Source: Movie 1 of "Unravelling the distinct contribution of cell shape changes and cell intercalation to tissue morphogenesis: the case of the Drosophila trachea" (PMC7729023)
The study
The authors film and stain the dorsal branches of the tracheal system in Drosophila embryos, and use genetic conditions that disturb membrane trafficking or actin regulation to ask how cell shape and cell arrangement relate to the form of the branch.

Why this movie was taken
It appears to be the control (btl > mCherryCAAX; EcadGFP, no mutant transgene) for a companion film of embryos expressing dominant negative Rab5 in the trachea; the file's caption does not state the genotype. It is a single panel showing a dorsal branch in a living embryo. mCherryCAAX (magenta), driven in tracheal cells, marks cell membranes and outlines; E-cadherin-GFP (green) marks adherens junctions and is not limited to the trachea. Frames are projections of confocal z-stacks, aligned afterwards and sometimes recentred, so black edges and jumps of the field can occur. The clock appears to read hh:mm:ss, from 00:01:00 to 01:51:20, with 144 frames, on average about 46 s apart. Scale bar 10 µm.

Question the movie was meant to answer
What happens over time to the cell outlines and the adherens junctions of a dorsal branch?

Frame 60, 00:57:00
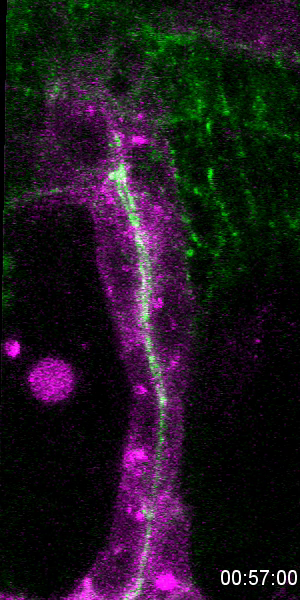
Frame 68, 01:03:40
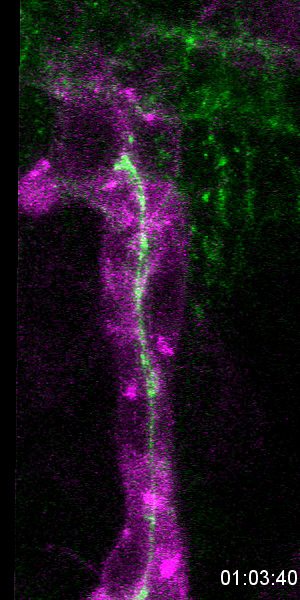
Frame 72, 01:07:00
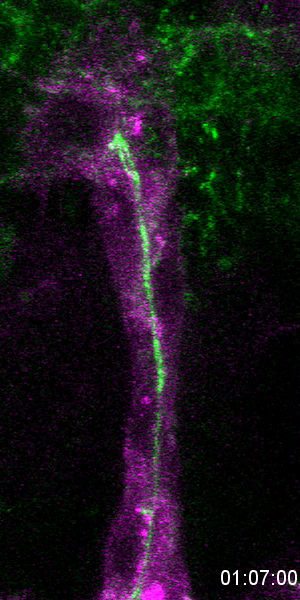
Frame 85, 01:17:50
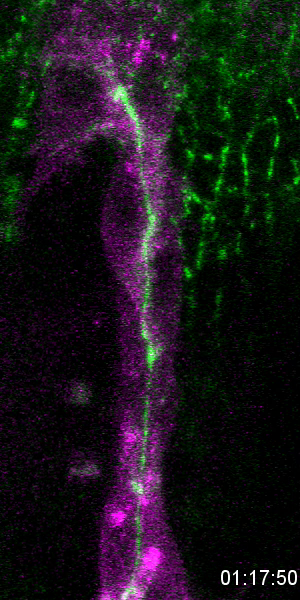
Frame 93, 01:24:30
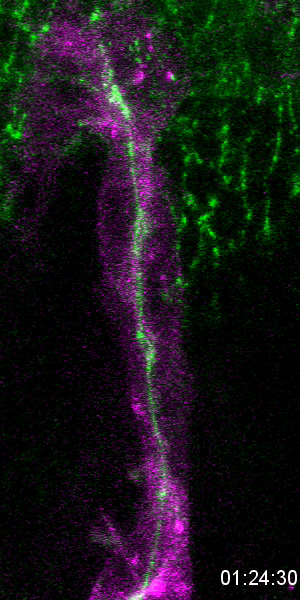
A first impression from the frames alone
Paired junctions condense into rings in an apparent base-to-tip order. Seen: a two-stranded stretch above the bright-to-faint transition shortens to a node by about 01:03:40 (frame 68). A thick E-cadherin stretch beside the flanking cells, with an abrupt lower end in frames 62-82, becomes a discrete loop by frames 103-111. The cap becomes a clear oval by frame 119. Known: stalk intercalation replaces intercellular junctions with autocellular ones and leaves small intercellular rings. Inference: zipping may start near the trunk and pass from cell to cell toward the tip, with each ring the remnant of a paired stretch closed from both ends. The notes describe the sites separately, not this sequence. Caution: the clock interval shortens from about 50 s to 30 s at about the time the flanking loop becomes clear, so changed acquisition or depth could have revealed an existing ring.

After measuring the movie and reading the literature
Fly airway seams close earliest near the trunk
In the one normal fly airway branch filmed, the double seam between paired cells becomes a single seam first next to the main trunk, but further out no reliable order could be shown, and the rings left between cells form together rather than one after another.

What fails comes first. The proposed base-to-tip relay of ring formation is not supported. It rests on one branch, and no second control film with E-cadherin exists here. When I swept 39 threshold and smoothing settings, the lower of the two outer gaps opened first in 20, the upper in 16, with 3 ties. The two middle rings condense together, and the cap loop is present from frame 1, collapses and reopens. The lower node is not finished at frame 68: its bright stretch measures 6.3 µm at frame 75.

What holds is familiar biology. As cells move from side by side to end to end, the paired junctions between neighbours are replaced by a single seam, leaving a ring at each cell boundary. Along the traced E-cadherin line, bright stretches carry about twice the signal of faint ones. Between frames 75 and 95 both middle bright stretches shorten, from 6.3 to 2.5 and from 5.7 to 3.5 µm, while the faint gap between them widens from 3.5 to 6.4 µm. Both end as small loops. The scheme in Fig. 1c shows this end state, and the Methods measure cells between 'intercellular AJ rings'.

One part of the order survives: the segment nearest the trunk is faint by about 19-29 min, before the other two, and is faint in 39 of 39 settings at the start of the sweep. In the Rab5DN film the segment under the basal node is also single, and the authors say that Rab5DN defects are more frequent distally. Fixed Rab5DN branches are mixed: two in Fig. 5f have an intercalated base, one in Fig. 5e has a non-intercalated stretch near the base.

The reader's caution about acquisition is fair. Red intensity steps near frames 72 and 97-101, and the ring holes become steadily visible near the second. The gaps and shortening run through both steps, and mCherry does not dip where E-cadherin does.

Seen: doubled stretches shortening, gaps opening, basal gap first. Inferred: that faint lines are autocellular. Untested: why the base leads, and whether other branches do the same. Fig. 3h shows stills of apparently this film without comment on order. The classic papers on this process were not reachable, so I do not claim the basal lead as new. Scoring many control branches by position would settle it.

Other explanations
1. Acquisition or depth revealed existing rings. For: red steps; Methods allow changed intervals (30-90 s), recentring and concatenated series; holes become steadily visible near frames 100-104. Against: N1 is loop-like at frame 68; zones and shortening run smoothly through the steps; mCherry does not dip in zone B. 10% for the zones, 40% for when the holes become visible.
2. Near-simultaneous conversion apart from the base, with no cell-to-cell relay. For: checks. Against: loose thresholds put B 10-18 frames before C. 75%; part of the best explanation.
3. Stretching of already single seams. For: the branch elongates. Against: nodes lose length while zone B gains it. 10% alone; contributes.
4. Rings are lumen dilations. For: holes open late and the cap reopens; no lumen marker in the film, so untested. Against: they sit where paired stretches condensed, and the paper measures cells from one 'intercellular AJ ring' to the next. 8%.
5. Zone A is faint because it lies deeper or is dim at the base. For: early basal signal is weak and noisy, and the first 20 frames are poor. Against: the line below N0 and the node itself are visible at the same time. 15%.

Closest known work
Nearest opened: PMC7729023 (source). Same: paired to single junction, rings between cells, distal bias of Rab5DN defects. Left as new: only that in 1 control branch the most basal segment is single before the others.
PMC7056964 (opened, keyword passages): Rab GTPases and intercalation, no order seen. PMC13552476 (opened, keyword passages): side-by-side to end-to-end intercalation citing Ribeiro 2004 and Caussinus 2008, no order seen.
PMC8380458, PMC6119192 (not opened, abstracts in search): zebrafish endothelial junction rearrangement.
Ribeiro 2004, Caussinus 2008 and Shaye 2008 were not reachable and may already describe the order.

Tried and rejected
My earlier reading that zone B clearly precedes zone C: withdrawn after the sweep (20 B first, 16 C first, 3 ties of 39). The sweep's loose thresholds also flag C at frame 40, where the weak cap edge enters the search range, so only 'stays faint' frames were counted. Node lengths after frame 98: detector collapses. Width kymograph: noisy before frame 60. Rab5DN kymograph: too short to order. Moesin films: no junction readout. One guessed PMC id opened an unrelated paper.

